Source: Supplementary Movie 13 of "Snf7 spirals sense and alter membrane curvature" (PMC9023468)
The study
The authors use high-speed atomic force microscopy (HS-AFM) to film purified budding yeast Snf7, the main ESCRT-III protein, assembling on artificial lipid bilayers. They vary the support under the bilayer (flat and rigid, nanopatterned, or soft) and the protein crowding, and examine how the spiral assemblies behave. There are no cells.

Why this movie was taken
It belongs to the soft-support experiments. A DOPC/DOPS (6:4) bilayer lies on a PDMS (silicone) layer about 10 µm thick, which, unlike mica, can yield. Snf7 was added at about 3 µM; this is a Snf7-only sample. The left panel is the time-lapse of one individual spiral, with parts of its surroundings. There is no fluorescent marker: grey level shows surface height (brighter is presumably higher). The printed clock runs from 0 to 105 s, apparently about 1 s per frame. By the last frame two still panels have been added: averages of seconds 0-27 and 28-105. The last movie frames probably repeat a held image. Scale bar 50 nm.

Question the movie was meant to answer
Does the topography of an individual Snf7 spiral on a soft support change over time, and if so, where in the spiral and when?

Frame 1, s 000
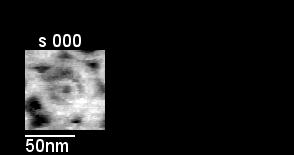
Snf7 has already assembled into a spiral on the membrane, so the movie starts with a mature polymer rather than with nucleation. Snf7 monomers bind acidic lipids such as DOPS through a cationic surface and join end to end into filaments (PMC4720517). In earlier work on flat supports, these filaments curled into flat spirals. Because the filament has a preferred curvature, inner turns are thought to be compressed (overbent) and outer turns stretched (underbent), so the spiral stores elastic energy like a watch spring (PMC6806514). On rigid mica the membrane cannot follow if the spiral tries to relieve that stress by buckling out of plane. PDMS may yield, and the experiment asks whether the spiral's height profile then changes. In cells, Vps4 and other ESCRT-III subunits remodel Snf7; here they are absent, so any change must come from Snf7, the membrane and its support, or the scanning tip.

At this moment the spiral's turns lie nearly level. A small inner ring, about 20 nm across and only a little lower than the outer turns, encloses a narrow dimple that reaches more than half way down toward the level of the pits outside, probably the hole that the innermost turn cannot close. A lower band separates the ring incompletely from higher surrounding material, probably outer turns that are poorly resolved. The deepest pits lie outside the spiral, probably exposed membrane between packed neighbouring assemblies.

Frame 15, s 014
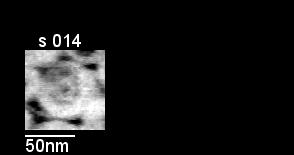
The spiral holds its shape over these 14 seconds: the inner ring keeps its size and place, and the dimple stays clearly lower than the ring in every scan, including the last one, so the innermost turn neither lifts nor closes its central hole. Around 7 s arcs concentric with the ring show briefly, which supports reading the surrounding material as outer turns of the same filament. The small changes in how sharp the dimple looks are scan-to-scan variation, not a change in topography.

One flank of the spiral stays lower than the rest throughout, perhaps because turns there are missing or the membrane beneath sits lower. The pits between assemblies also persist, and the narrow groove linking two of them comes and goes, as expected if tightly packed neighbours shift slightly or the tip resolves the gap unevenly. If elastic stress is stored here, a yielding support has not been enough to release it as visible buckling so far, perhaps because an energy barrier keeps the spiral flat.

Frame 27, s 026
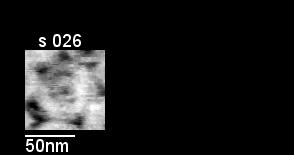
The spiral is still in its flat state at 26 s, with no part of it rising stably above the rest. The central dimple stays distinct inside an innermost turn of unchanged size and place, and that turn keeps its height relative to the outer turns to within the usual scan-to-scan variation. The polymer therefore seems to keep its inner curvature, with no sign of net tightening or unwinding, and no gradual sinking of the centre that would hint at a slow creep of the support.

The low flank is the least steady part: it deepens into a narrow slit near 16 s and again at 24 s, recovering within a couple of seconds each time. Turns there may be loosely packed and briefly part, but the slits run along the scan lines, so tip contact could also produce them. At 26 s the inner ring is patchy and its dimple spreads to one side, although the ring as a whole is not lower than before. One such scan cannot separate a real loosening or tilting of the inner turns from noise; it would have to persist to count as a topography change.

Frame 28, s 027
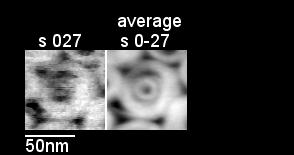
The innermost turn of the Snf7 spiral drops in the 27 s scan. Its ring, which kept nearly the same height in all earlier scans, falls in this single scan to the level of the dimple it encloses, so ring and dimple merge into one low patch. The dimple itself is no deeper than before. The step is far larger than the earlier scan-to-scan variation, although one scan cannot yet show that it lasts. Buckling toward the support would lower the turn this way, and so would its loss or displacement by the tip.

The average of the first seconds shows what preceded the drop: a concentric, nearly level spiral. The innermost turn, roughly 17 nm across at its crest, sits a little lower than the broad outer rim, which crests about 21 nm from the centre. That inner radius of 8-9 nm is far tighter than the roughly 20 nm target radius used in one ESCRT-III filament model (PMC6806514), so the inner turn is probably strongly overbent. Its sharpness in the average means that it barely wandered, held in place despite the strain, probably by the surrounding turns.

The low flank is a crescent following the ring's curvature, so it is probably a real gap between inner and outer turns. Triangular pits lie where the spiral meets curved neighbours, as expected of crowded discs pressing together.

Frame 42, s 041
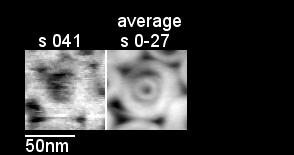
The innermost turn, which dropped within a single scan at 27 s, has stayed down, so this is a lasting change in topography. The ring does not clearly re-form in the following scans. A patchy depression roughly 20-25 nm wide occupies the area of the former ring and its dimple. Its depth fluctuates, shallower near 34 s and deeper at 36 and 41 s, when it nearly joins the crescent gap.

The change is mainly in the turn itself: the ring has come down almost to the dimple's level, while the dimple has not deepened. The outer rim holds its radius and the pits between neighbours largely hold, so the whole assembly has not sunk or come apart. Probably the overbent inner turn has buckled toward the yielding support while the crowded rim stays anchored, and a one-scan onset after 27 quiet seconds fits crossing an energy barrier. Whether membrane went down with it is not shown, because the tip may not reach the bottom of a dimple this narrow. Loss or disordering of the inner turn, perhaps helped by the tip, would look much the same, since removing the turn would also leave a floor at the dimple's level.

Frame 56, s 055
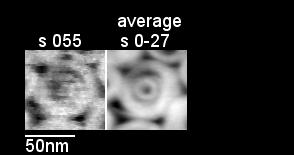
The spiral's interior rises part of the way back from about 45 s, so the lowered state is not rigid. In most scans from 45 to 54 s its average level is close to that of the flat state, with brief returns to the low level at 47 and 49 s. The shape does not return, however: the sharp ring with its central dimple is missing, and the interior is instead a shallow, off-centre saucer, about 20-25 nm across. The inner filament has therefore probably come up without regaining its ordered turn, or lies there loosely.

Between 46 and 53 s the crescent gap separates from the hollow again, with higher material between them. This, together with the regained height, makes permanent loss of all the inner turns less likely; refilling by new Snf7 is possible but would have to occur within seconds. By 55 s the interior is sinking again and the hollow spreads patchily toward the crescent. Inner turns held loosely on a yielding membrane could flex this way, though tip contact may contribute.

The outer rim holds. A groove opens along one neighbour at 53 s and partly remains at 55 s, and the boundary with a neighbour on the side away from the crescent has been growing lower since about 35 s, perhaps a small shift in packing.

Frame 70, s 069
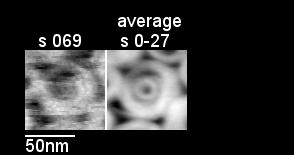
The spiral's interior comes up once more and then settles low. In the 61 s scan a disc of material stands nearly level with the rim, ringed by a faint groove; by 62 s it has dropped again and stays down to 69 s. The hollow is now rounder and better centred than at 46-55 s, roughly 25 nm wide, filling most of the area inside the higher rim. Its floor is flat, with no central dimple: the middle lies level with, or slightly above, the zone where the ring used to be. The inner turns therefore seem to be down together, which fits buckling toward the yielding support better than damage at one spot. The single high scan suggests that filament is still there, although one noisy scan does not prove it.

The crescent gap deepens into a slit around 61-65 s, longer than its earlier brief openings, then eases a little. The turns beside it may have separated or tilted as the interior sank. The rim otherwise holds. From about 62 s a low patch appears between the neighbours beyond the crescent, roughly 10 nm from where an earlier pit fills in. The neighbours there have probably repacked at about the time the interior fell. The whole field also moves by about 2 nm near 64 s, too little to explain either change.

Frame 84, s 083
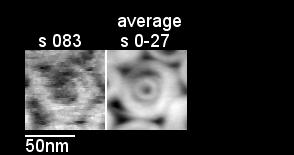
The spiral stays in its lowered state through this interval, without the recoveries seen around 50 s and at 61 s. Its interior is a hollow about 26 nm wide with a flat floor, and the innermost turn does not re-form as a ring around a dimple. The sunken shape now holds more steadily, but the earlier partial returns show that it can be left, so the movie does not show which state is the more stable one on this yielding support.

The outer turns hold a continuous high band around most of the hollow, clearest from 74 to 78 s, with its crest still about 21 nm from the centre, so the change remains confined to the inner part. In scans averaged over this interval the middle of the floor stands slightly higher than the zone around it, which keeps lowered filament plausible. Single high patches at 78 and 81 s are weaker evidence, since they run along the scan lines and trace no turn.

The crescent gap is sharp at 74 and 78 s but faint at 76 s, and by 83 s it blends into the hollow, so it flexes within seconds. The low patch between the neighbours beyond it fades at times too, which leaves lasting deformation there uncertain.

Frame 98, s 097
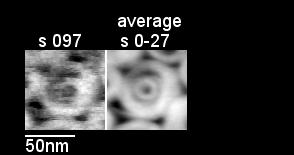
The centre of the spiral deepens at about 90 s, a second change within the lowered state. Until 89 s the interior still has a flat floor, and at 88 s it stands part of the way up toward the rim while the crescent gap stays deep. In the 90 s scan a compact pit, 15-20 nm across, opens where the early dimple lay, and its lowest point reaches about the level of the pits between spirals. It is present in each scan to 95 s, then becomes a shallower, wider hollow at 96-97 s. The inner turns therefore do not lie in one fixed sunken shape: the interior changes from a flat-floored basin to a funnel.

At 90-92 s higher material separates the pit from the crescent gap, so filament probably remains there. A central hole that gets deeper fits inner turns spreading or being drawn down around it, but the opposite is also possible: filament or membrane that covered the middle of the floor has moved away and lets the tip reach lower. A faint edge within the hollow at 97 s could be an inner turn. The early ring at near-rim height does not return, because the walls of the funnel rise smoothly to the rim.

The outer turns hold, and the low spot between the neighbours beyond the crescent is present in most scans, steadily from about 88 s, supporting a lasting shift in packing or shape there.

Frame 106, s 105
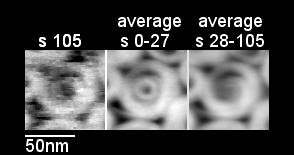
The Snf7 spiral ends in its lowered state, and the 28-105 s average shows that the early ring and dimple are gone, replaced by a hollow about 30 nm across that includes the crescent gap. The average centre is no deeper than the early dimple was; what has gone down is the turn around it. The broad outer rim keeps its crest about 21 nm from the centre, and the pits on the side away from the crescent stay recognisable, so a drift of about 2 nm cannot explain the loss. The crescent is the deepest part within the rim, though shallower than the pits outside.

The average hides continuing movement. The central pit returns at 99 and 101 s, when a curved groove joins it to the crescent, and a central low remains from 103 to 105 s. At 101 s its bottom is about as low as the pits outside, so the middle itself may hold little or no filament, while intermediate material around it probably does. Beyond the crescent, pits have shifted or faded, supporting altered packing there.

With Vps4 and other ESCRT-III subunits absent, Snf7's stored stress probably helped drive the inner turns toward the yielding support. In one simulation, however, tension in a flat spiral alone gave only a shallow dent, and a tilt of the filament's membrane-binding face was needed for a deep buckle (PMC6806514); the movie cannot show such tilt. Tip-assisted disordering or turn loss also cannot be excluded from one spiral.

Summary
Snf7 monomers bind acidic DOPS lipids and join into a filament that, in earlier work, curls into a spiral with overbent inner and underbent outer turns, storing elastic energy. Here a mature spiral, crowded by neighbours, sat on a bilayer over yielding PDMS. From 0 to 26 s its turns lay nearly level: a stable inner ring about 17 nm across at its crest surrounded a narrow dimple, with a crescent-shaped gap on one side. In the single scan at 27 s the ring fell to the level of the dimple, which did not deepen. The interior then changed in stages: low until 44 s, partly raised from 45 to 54 s, nearly level with the rim for one scan at 61 s, a steady flat-floored basin about 26 nm wide from 62 to 89 s, and from 90 s a funnel whose central pit at times reached the depth of the gaps between spirals. The ordered ring never returned, and the outer rim kept its crest about 21 nm from the centre. Probably the strongly bent inner turn released stress by buckling toward the support. No Vps4 or other ESCRT-III subunit was present, so the change required neither.

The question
Yes: the spiral's topography changed, in its innermost turn, at 27 s and within about one second. The loss of the ordered ring lasted to the end, but the height of the interior did not stay fixed. The 0 s scan and the 0-27 s average show the flat state with its ring and dimple; the 83 and 105 s scans and the 28-105 s average show the hollow inside a preserved rim. The averages confirm two states but hide the partial recoveries and the late central pit, and they do not independently time the switch. The cause is answered only partly. Loss of the inner turn would also leave a floor at the dimple's level, and tip-assisted disordering is possible. The partial recoveries favour filament that stays. So does another Snf7 spiral filmed on the same kind of support, whose centre dropped four times, for 2 to 28 s each, and came back every time.

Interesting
First, the crescent gap exists before the switch, stays in place and is the deepest part within the rim in the later average. It could be a weak site where poorly supported inner turns begin to yield. This is a guess; many spirals could be compared to see whether those with gaps switch sooner.

Second, the spiral loses its ordered ring in one scan, while its interior later rises, settles and deepens again. Order and height may therefore be separate: the inner turn may come loose first and then move up and down with the membrane. In one simulation, tension alone gave only a shallow dent, and a tilt of the filament's membrane-binding face was needed for a deep one (PMC6806514), so a filament twist may also be involved. I am fairly sure of the stages and unsure of their cause. Faster scans at several tip forces, plus cryo-electron tomography of Snf7 on soft membranes, could separate mobile filament from tip effects or loss.

Third, pits among the neighbours beyond the crescent shift by roughly 10 nm at about 62-65 s, close to when the interior falls again, and the boundary with a neighbour on the opposite side grows lower from about 35 to 60 s. Crowded spirals may pass stress to one another, so one changing shape could affect another. Confidence is low, since the timing could be coincidence. Wider fields could test whether neighbours switch together, and sparser spirals whether crowding matters.

